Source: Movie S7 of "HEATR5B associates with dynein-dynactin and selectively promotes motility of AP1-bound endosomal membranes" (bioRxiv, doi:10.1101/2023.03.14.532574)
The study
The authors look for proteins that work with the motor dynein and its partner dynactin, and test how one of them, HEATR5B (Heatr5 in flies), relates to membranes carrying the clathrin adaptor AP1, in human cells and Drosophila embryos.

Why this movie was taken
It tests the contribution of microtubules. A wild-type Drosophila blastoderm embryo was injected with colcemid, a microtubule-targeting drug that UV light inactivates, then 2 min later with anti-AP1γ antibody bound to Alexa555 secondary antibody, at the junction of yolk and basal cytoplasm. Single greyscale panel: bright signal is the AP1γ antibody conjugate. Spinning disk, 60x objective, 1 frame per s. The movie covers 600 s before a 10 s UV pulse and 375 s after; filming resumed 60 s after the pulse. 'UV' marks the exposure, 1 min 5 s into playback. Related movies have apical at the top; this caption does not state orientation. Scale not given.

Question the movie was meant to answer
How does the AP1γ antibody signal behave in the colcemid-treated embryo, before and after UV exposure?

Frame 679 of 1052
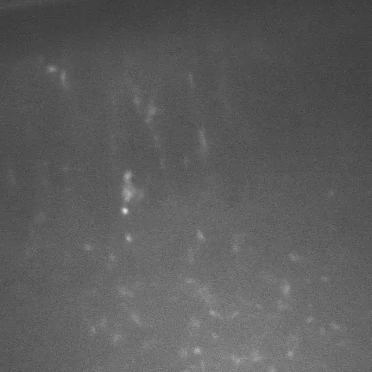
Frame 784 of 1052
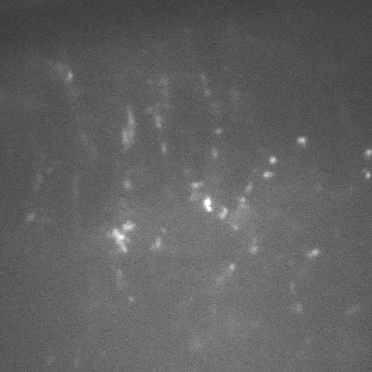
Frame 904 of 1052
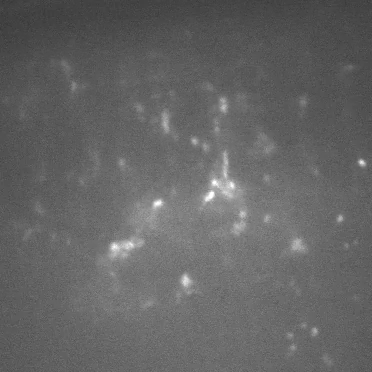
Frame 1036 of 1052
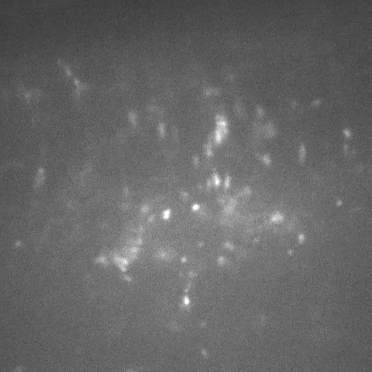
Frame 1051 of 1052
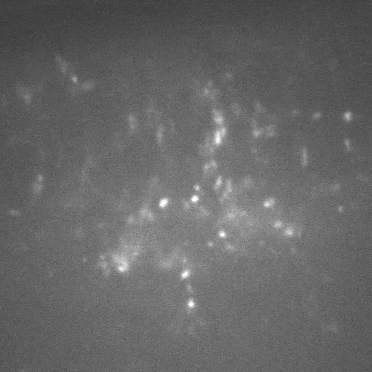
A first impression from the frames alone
A thin beaded process drawn from a cluster gives way to a file of puncta. A narrow straight process enters the channel with its base still attached to a cluster (871-904), then separate puncta occupy the same line (931-1036). Motors can draw tubules from membranes, and AP1 acts in carrier formation at Golgi and endosomes (established knowledge). Pulling and break-up of an AP1 tubule is possible; so is a tightly spaced file sharing one track (inference).

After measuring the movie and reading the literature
Thin AP1 rod mixes separately arriving bodies
In one event in one embryo, a thin AP1-labelled rod seems to be drawn from a cluster and break into beads, but a streak already lay where its upper part formed and the two bright beads that were tracked came from a neighbouring cluster; whether any of it was a continuous membrane tube was not tested.

Limits first: this is one event in one embryo. The deciding test, a membrane or cargo label at higher speed and resolution, cannot be run on a single-label movie, so membrane continuity and the force involved are untested.

The injected antibody marks AP1, a coat adaptor of endosomal and Golgi membranes, in a fly embryo whose microtubules are recovering. AP1 bodies move through narrow channels between nuclei. The first reader saw a beaded process drawn from a cluster and replaced by a file of dots, and suggested that a tubule may be pulled and broken, or that vesicles share a track.

The shape is real. From frame 867 a rod 31-36 px long, no wider than a spot, stands on the cluster, and over 865-871 signal shifts from cluster into channel.

Its history does not match a simple draw-and-break. In 6 of 6 sampled frames before it forms, a separate streak already lies where its upper half will be, with a gap below. Of 23 frames in 867-911, 8 are continuous, 8 have a gap and 7 are intermediate. Two bright beads of the later file were tracked; 2 of 2 lead to a different cluster on the left. The dimmer beads were not tracked.

Several measurements go the other way. The gap at 877-885 keeps more signal (13-26) than before the rod formed (3-6). The streak brightens after contact. At 915-945 an upper piece moves away, and its identity with the earlier streak is inferred, so one detachment from the rod remains possible. Long vertical shapes are also commoner here (77 of 6497 objects) than in any other panel measured, although crowding was not matched.

Overlap can mislead: two dots in the same channel read as one shorter rod and as two dots later. Files of AP1 dots appear in 2 of 5 other movies opened, which are 3 independent recordings; a lasting attached process appears in 0 of 5. Fig S13B shows such a file without calling it a tubule; the paper uses Movie S7 only for arrest and restart of transport.

I favour crowding of separate AP1 bodies (about 65%). A continuous stretch at some point has about 25%, and a tube whose break-up feeds the file about 8%. Motor-made AP1-linked tubules are known in mammalian cells (PMC9081326), so only the setting would be new. Interest is low.

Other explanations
(a) Some part of the rod in 867-911 is a continuous motor-drawn membrane: about 0.25. For: signal shift, continuous runs 869-873 and 905-911, residual link at 877-885. Against: pre-existing streak, repeated gaps; no membrane label. (b) Break-up of such a tube feeding the later file (subset of a): about 0.08. For: the upper piece that moves away at 915-945, and untracked dim beads. Against: 2 of 2 tracked bright beads came from elsewhere; the upper piece did not fragment into puncta while tracked. (c) Antibody cross-linked aggregate being stretched (inference; the conjugate is bivalent): about 0.1, overlapping the others; bent bright bodies also exist before UV (571-641). No non-crosslinking label is available to test it. (d) Drift, splice or focus artefact: under 0.05; z motion was not measurable.

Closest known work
Nearest opened: PMC9081326 (passages; KIF13A review): AP-1-linked, motor-generated recycling endosome tubules in mammalian cells. Same: AP1 membranes drawn into tubules by a motor. Differs: organism, motor, and tubes shown with membrane markers. Left as new if a tube were proved: the fly blastoderm setting only. PMC10690479 (opened, passages; published version of the source): same assay and movie; says AP1 is on tubular endosomes and measures TGN-associated tubules in HEATR5B KO human cells, not embryo rods. Not opened, abstract openings only: PMC11567898 (ARF1 compartments), PMC6733968 (elongated AP-1 structures by STORM), PMC4021352 (motor tension on carriers).

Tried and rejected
Spot-sum fit of the axial profile: non-unique, does not decide. Transverse width: limited by optics. Ridge contiguity: path switches and fails after about frame 913 (values 0 or 2-6 px), so gap ratio and tracks were used. Streak back-track before about 825: discarded, it jumped to a bright passing particle. Greedy tracks use a 5-6 px search radius in a crowded region and were checked only against stills. Long-object rate as a microtubule test: confounded by crowding and brightness. Speed: S7 has no scale; the ~0.11 um/px from Fig 6A and S6 is only assumed for S7, so 16 px in 4 s (about 0.4 um/s) is not used as evidence. Seven literature searches found no embryo AP1 tubule break-up.

